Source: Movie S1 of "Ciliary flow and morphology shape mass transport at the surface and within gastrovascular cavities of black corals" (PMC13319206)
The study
The authors compare two co-occurring black corals collected off Gran Canaria, the bushy, branched Antipathella wollastoni and the unbranched, whip-like Stichopathes sp. They combine high-speed microscopy, flow imaging and oxygen measurements to ask how colony shape and surface cilia relate to water flow and exchange at the tissue.

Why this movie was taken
It belongs to the basic description of cilia on the coral tissue. A live fragment about 1 cm long sat in seawater in a thin chamber on a glass slide under a light microscope and was filmed with a high-speed camera (420–720 frames per second for this type of recording). No fluorescent marker is described; the image is greyscale. Its flat grey look suggests that the average image was subtracted, as in the authors' beat-frequency analysis, so that brightness would show change from the average, but this is not stated for this file. One panel, no clock, no scale bar. The species, body region and playback speed are not given. No treatment is mentioned.

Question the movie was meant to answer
What do individual cilia at the tissue surface do over time, and can their motion be resolved?

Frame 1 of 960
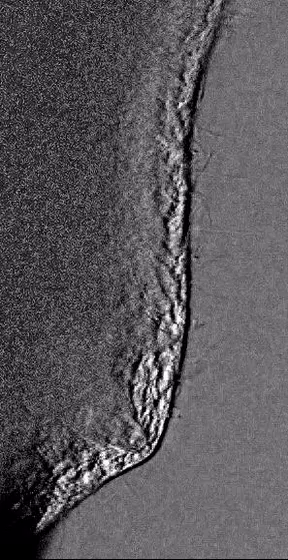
The living surface of a black coral is seen here in profile, its outer epithelium meeting seawater. Black corals carry a thin layer of tissue and small polyps over a dark, protein-and-chitin skeleton; whether this rounded, sharply bending edge is a polyp, a tentacle or the tissue between polyps cannot be told. In other anthozoans, each epidermal cell typically bears a single motile cilium, in which dynein motors slide microtubule doublets to bend the shaft. At this scale viscosity dominates, so a cilium moves water only by an asymmetric stroke, and many together can stir the slow layer next to the tissue, where oxygen otherwise crosses mainly by diffusion. The movie asks whether single cilia can be followed through their strokes.

The epithelium looks continuous, and fine, separate, curved filaments project from its upper and middle stretches into the water. They are probably cilia, held at different angles and sparse enough to tell apart; few are evident around the lower bend, though they may be out of focus or lack contrast there. If the average image was subtracted, the strong relief along the edge suggests the tissue itself sits slightly off its mean position. One frame cannot show beating.

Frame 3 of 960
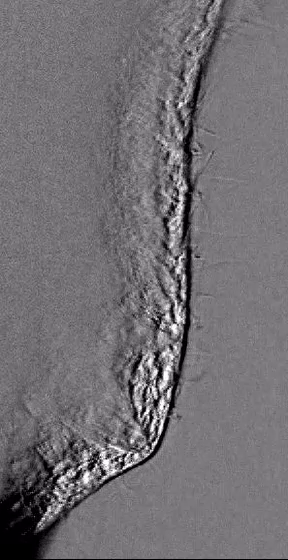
The cilia are probably partway through their strokes while the epithelium beneath them holds still. Along the upper and middle surface, filaments that looked faint and curved now stand out as finer, straighter shafts. Neighbours point at different angles, some crossing or converging near the upper stretch and one reaching almost straight out into the water, so they do not share a single posture. The tissue outline and its cell-scale texture have not shifted, so any change of posture belongs to the cilia rather than to a contraction of the tissue.

If these are consecutive camera frames, only about 3–5 milliseconds have passed, probably a small part of one beat. Stroke direction and frequency cannot be read yet, and part of the change may simply be better clarity. The interior's shift from dark to mid-grey is most likely an imaging effect, not physiology. Faint filaments near the lower bend suggest that the sparseness noted there was partly poor contrast.

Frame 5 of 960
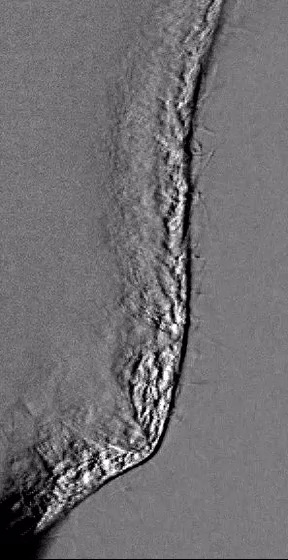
Individual cilia are probably bending at different points in their own cycles, while the epithelium that anchors them stays still. On the upper stretch, a small cluster that formed an angular, crossing figure becomes a rounder loop close to the surface, as expected if a bend is travelling along a shaft or one cilium is sweeping across another. Just below it, the obliquely held cilium keeps nearly the same angle but fades, and the one that reached straight out into the water is no longer distinct. Neighbours are therefore not changing in step, although two frames are too few to rule out a wave passing along the surface.

Fading may mean that a cilium swung out of the focal plane, or only that its faint contrast was lost. The underlying motor activity is inferred: dynein sliding on one side of the axoneme would bend the shaft locally without any movement of the cell. Power and recovery strokes cannot yet be told apart.

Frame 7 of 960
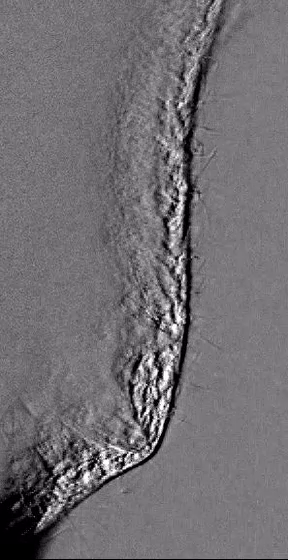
The cilia have probably advanced little through their beat: several are distinct again in nearly the same postures, over an epithelium that has not moved. On the upper stretch, the oblique cilium that had faded is clear once more at almost its former angle, a straighter shaft above it points out into the water, and the small loop between them and the surface persists. Farther down, toward the bend, slanted and outward-pointing shafts are also easier to see.

The earlier fading was therefore more likely lost contrast than a swing out of focus, and the evidence that neighbours were bending out of step is weaker than I suggested.

If these are consecutive camera frames, only about 3–5 milliseconds have passed. Cilia in many other animals beat at roughly 10–20 cycles per second, so dynein would have driven each through perhaps a tenth of a cycle or less. The varied angles still suggest different phases, but do not prove it.

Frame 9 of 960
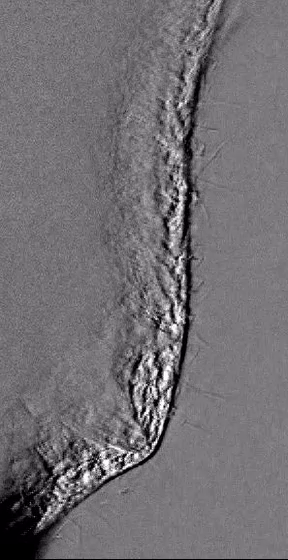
Several cilia now show more of their length reaching into the water, probably because they are straightening or their outer parts have come into the focal plane. A cilium's axoneme does not lengthen within milliseconds, so real growth is ruled out. On the upper stretch, the oblique cilium keeps its angle but can be traced farther toward its tip, and a second shaft just below it now slants the other way, so the two diverge from nearly the same patch of surface. The small loop beside them is less distinct. Just above the lower bend, long, fairly straight shafts also stand out, supporting the view that cilia there were poorly resolved rather than absent.

The diverging pair suggests different beat phases, though cilia at different depths could look the same. No shaft has clearly swept through an arc, so stroke direction remains unknown. The epithelium keeps its outline, giving no sign of contraction.

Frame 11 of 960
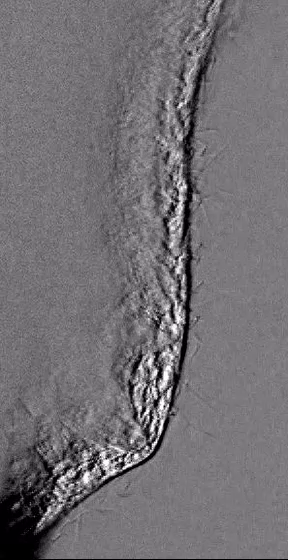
The cilia are probably leaving the extended postures of the last frame, some bending nearer the surface and others perhaps swinging out of the focal plane. On the upper stretch, the long diverging pair can no longer be traced far into the water, and shorter, more curved filaments lie close to the epithelium. Just above the lower bend, the outward-pointing shafts have mostly faded, while one slanted shaft higher up persists. Below the bend, a hooked filament is now clearer, so cilia probably continue around the corner.

A bent shaft held close to the surface would suit a recovery stroke, because it drags less water back. However, no single cilium can be followed from straight to bent, and contrast has flickered before, so this is a guess. If these are consecutive camera frames, only about 14–24 milliseconds have passed since the start, probably less than half a beat at 10–20 cycles per second. The epithelium itself has not moved.

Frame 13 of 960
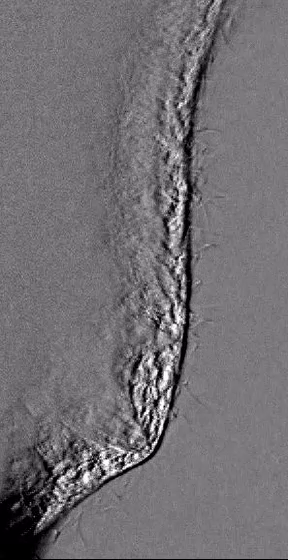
At least one cilium now appears to be bending along its shaft while its base stays anchored. Near the top of the upper stretch, a short, nearly straight shaft pointing into the water becomes a longer arch, its outer part curving toward the lower bend. This is the clearest case so far of one cilium probably followed between frames. Dynein sliding could create such a bend, and drag from the water would make the tip lag behind the base. The extra visible length is probably outer shaft coming into focus.

Farther down, other cilia also reach outward again, some slanted and some curved, and curved filaments beneath the bend are easier to trace. This return of extended shafts weakens my suggestion that the cilia were folding into a recovery stroke.

The epithelium keeps its outline, so the motion is ciliary. A single arch does not reveal which way the effective stroke goes, and no full cycle has been seen.

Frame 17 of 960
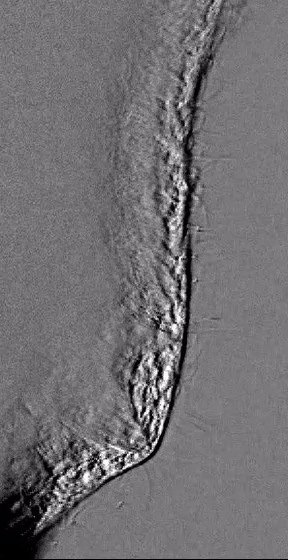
Some cilia now probably stand fully extended, while neighbours remain bent close to the epithelium, so the beat phases along this surface look mixed. Several nearly straight shafts project almost at right angles to the tissue, in small groups of near-parallel shafts at intervals along the upper and middle stretches; video compression may exaggerate their straightness. Between them, long shallow arcs lie nearly along the surface, and just above the bend a few slanted shafts lean toward it. An upright shaft sets more water moving than one bent near the wall, so the extended groups could be in an effective stroke, but no sweep is resolved that would confirm it.

The arch near the top did not persist, so I cannot follow that cilium onward. Small groups sharing a posture suggest local coordination between neighbours, perhaps through the water, though a travelling wave is not shown. The epithelium stays still.

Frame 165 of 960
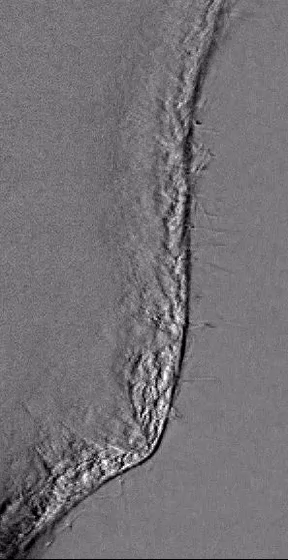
The cilia are still beating along the same stretches of epithelium, now roughly four beats into the recording, and their stroke is regular. Postures along the surface recur about every 36–42 file frames, as expected if dynein activity repeats the same bending cycle in each axoneme. If every camera frame was kept, that is roughly 10–20 beats per second, within the range known for cilia of many other animals. A thin shaft still looks quite different within a few frames, because it sweeps past its own width in a small part of a beat.

Nearly straight shafts again reach into the water along the upper and middle surface and just above the bend, while a tuft of crossing, slanted filaments lies close to the upper tissue. Such mixed postures after several cycles support cilia in different beat phases, rather than one brief arrangement. There is no field-wide synchrony.

The epithelium keeps its outline and cell texture, so there is no obvious contraction. Its relief is softer, and the dark patch below the bend has largely cleared; if the average was subtracted, the tissue has probably drifted minutely toward its mean position. Stroke direction remains unresolved.

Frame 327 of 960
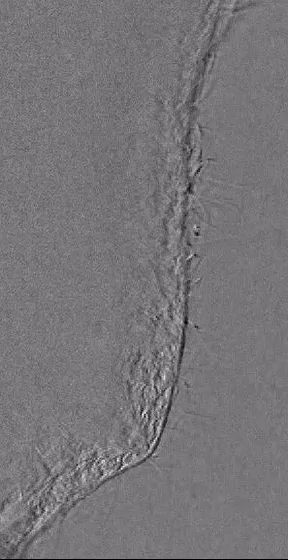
The cilia keep beating along the same stretches of epithelium, so the motors show no obvious loss of activity over many cycles. Postures remain mixed: on the upper and middle surface some shafts arch or hook close to the tissue while fainter ones reach outward, and a cilium now projects from the corner of the bend, confirming that this part is ciliated too. Small dense points sit among the shafts beside the tissue. They may be bent segments seen nearly end-on, which would mean that some strokes leave the focal plane, although particles near the cilia could look similar.

The epithelium keeps its shape and cell texture, with no clear contraction or cell loss. Its relief has softened further and the dark patch below the bend is gone, so the tissue has probably settled closer to its mean position rather than changed structure. Individual postures can be resolved, but the direction of the effective stroke and any travelling wave remain unproven.

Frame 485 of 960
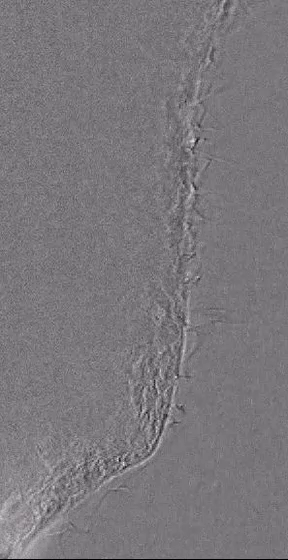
The cilia are still beating across the whole visible surface about halfway through the recording, and the stretch below the bend remains as active as it has been since the first frames. Curved shafts there lean out into the water, then lie flatter along the epithelium within a few frames. Just above the bend, an outreaching shaft is followed by a tight hook carrying a dense point against the tissue, probably as one cilium folds or curls out of the focal plane. In this patch extended shafts and compact hooks come back at the same place about every 36–37 frames. That repetition makes the hook part of the stroke rather than a drifting particle. Farther up, a few near-parallel shafts extend together while others nearby stay bent, which again suggests local coordination, but no travelling wave.

The epithelium keeps its shape and cell texture. Its edge contrast passed through neutral at about frames 385–410 and is now weakly reversed, which suggests that, with the average subtracted, the tissue has crept minutely past its mean position. This slow drift is probably passive and separate from the rapid ciliary beating.

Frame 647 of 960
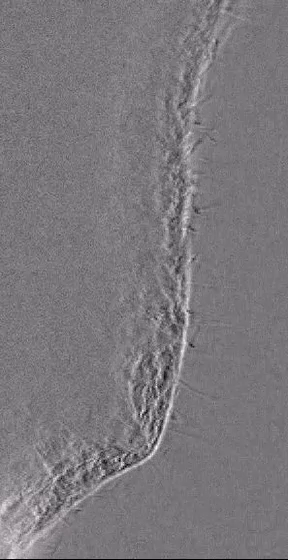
The cilia are still beating about two-thirds of the way through, and just above the bend a probable stroke can be followed from start to tilt. A cilium begins as a short stub with a dense point at its base, then reaches out as a long, fairly straight shaft that tilts toward the bend within about eight frames. Almost the same posture was seen about 38 frames earlier, at frames 605–607, with compact hooks held against the tissue in between. One beat here therefore lasts about 36–38 frames, or roughly 11–20 beats per second if every camera frame was kept. Cilia in this patch stay curled beside the tissue for close to half of each cycle and extend only briefly.

A quick sweep by an extended shaft, followed by a longer curled phase near the wall, would suit an effective stroke toward the bend and a recovery stroke close to the surface. It is still only a candidate: several cilia overlap here, and some extended shafts swing the other way.

The epithelium keeps its shape and cell texture. Its relief has strengthened again, which with the average subtracted suggests continued slow drift away from the mean position, without visible contraction or cell loss.

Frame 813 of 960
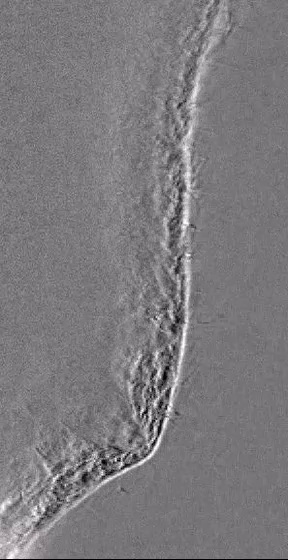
The cilia keep beating late in the recording with an unchanged rhythm, so the dynein motors are still supplied with ATP, though the movie spans too little time to test endurance. Below the bend, one or two cilia probably pass from extended to curled within about six frames. A long shaft reaching into the water swings a little toward the bend, gives way to two diverging shafts, then to a compact dense hook in nearly the same place. A bend concentrated partway along a shaft, with the rest leaving focus, would explain why that hook sits clear of the tissue, although a passing particle remains possible. Meanwhile, a shaft above the bend stays nearly straight out and another nearer the corner stays hooked, so phases remain mixed.

The slower motion that can be tracked from frame to frame does not run one way along the epithelium: shafts on the upper stretch move mainly toward the bend, as do those below it, while many just above the bend move away from it. This may show recovery strokes in some places and effective strokes in others, so a single stroke direction cannot be assigned.

The tissue's stronger relief fits continued passive drift from its mean position; its outline shows no obvious contraction or cell loss.

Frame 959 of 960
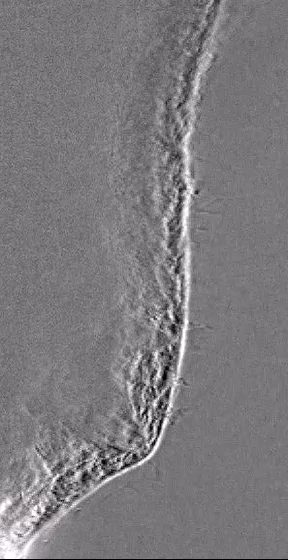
The cilia are still beating as the recording ends, at about the same rhythm, and neighbouring patches of epithelium are at different phases. On the upper stretch, a dense point beside the tissue swells and then fades over about eight frames, while another a short way toward the bend grows denser as nearby outstretched shafts become harder to trace. Both points stay in place, as expected of cilia curling above fixed bases and unlike particles carried by flow. Just above the bend, another long shaft has again tilted toward the bend and given way to hooks. Beats there take about 36–37 frames against about 40 on the upper stretch, so the two patches slip past each other and no single steady wave can link the whole surface. A wave among close neighbours remains possible.

Shafts look fainter than at the start, but with the beat period unchanged this is more likely drift in focus or position than failing motors.

The movie therefore resolves individual cilia, a recurring stroke and its approximate frequency, although the effective direction remains unsettled. In the stony coral Porites, beating cilia mix the lower boundary layer and soften oxygen extremes at the tissue without consistently raising total oxygen flux [PMC7200650]; these cilia may do likewise, but no flow is visible here. The epithelium shows no obvious contraction.

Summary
This black coral epithelium carries motile cilia that bend and beat independently of the tissue holding them. Dynein presumably drives the bending, as in other motile cilia. In frames 1–17, fine shafts on the upper and middle surface, and around the bend, change between outstretched, arched and flattened postures while the tissue outline holds still. The movement is rhythmic: postures recur about every 36–42 file frames, some 25 beats in all, and the rhythm is essentially the same at the end. Just above the bend, each beat combines a long curled phase beside the tissue with a brief extension into the water. There is no stop and no field-wide synchrony.

If every camera frame was kept, the beat is roughly 10–20 per second and the recording spans only about 1.3–2.3 seconds, so it says little about endurance. Shafts grow fainter toward the end, probably through drift in focus or position. Meanwhile the tissue edge goes from dark, through neutral at about frames 385–410, to bright. With average subtraction, this suggests slow one-way drift, not a structural change. In the stony coral Porites, ciliary beating mixes the lower boundary layer and softens oxygen extremes at the tissue, without consistently raising total oxygen flux [PMC7200650]; here neither flow nor oxygen is visible.

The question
The movie largely answers this. Individual cilia can be resolved as separate shafts that extend, arch, hook and change angle from fixed places, with neighbours in different postures (frames 7, 17, 485 and 959). Their beat can be timed: about 36–37 frames just above the bend and about 40 on the upper stretch. Above the bend, the extended tilt at frames 605–607 recurs at 643–645, with hooks between, so a patch of cilia can be followed through a full cycle. One shaft cannot be traced without a break, because it fades or leaves focus while curled. Quick tilts toward the bend suggest an effective stroke, but slower trackable motion runs in different directions along the edge, so stroke direction is unresolved. Different periods argue against one steady wave along the whole surface; short-range waves remain open. The kymograph does not help, because its line misses the clearly visible cilia and mainly records the slow background change.

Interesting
1. Beating shafts keep to fixed places along the edge in both halves of the movie, and patches differ in period. Ciliated cells may be patchy in this optical section, and distant patches do not stay phase-locked. Confidence in fixed places is high, in weak long-range coupling moderate. Scanning electron microscopy could map spacing; phase maps at normal and raised viscosity could test coupling.

2. Compact dense points and hooks recur at the same places in each beat, most clearly above the bend. Cilia probably curl out of plane in a recovery phase; a lasting deformation caused by stress or a trapped particle would not explain the regular return to a straight shaft. Confidence in cyclic curling is fairly high, in its being the recovery stroke moderate. Membrane-labelled three-dimensional imaging would show the path.

3. The tissue edge reverses contrast steadily, and the edge in Movie S5 of the same paper also reverses. Slow contraction or relaxation is possible, but passive drift revealed by average subtraction seems likelier; confidence in an active cause is low. Unsubtracted recordings with fixed reference beads and a muscle relaxant could test it.

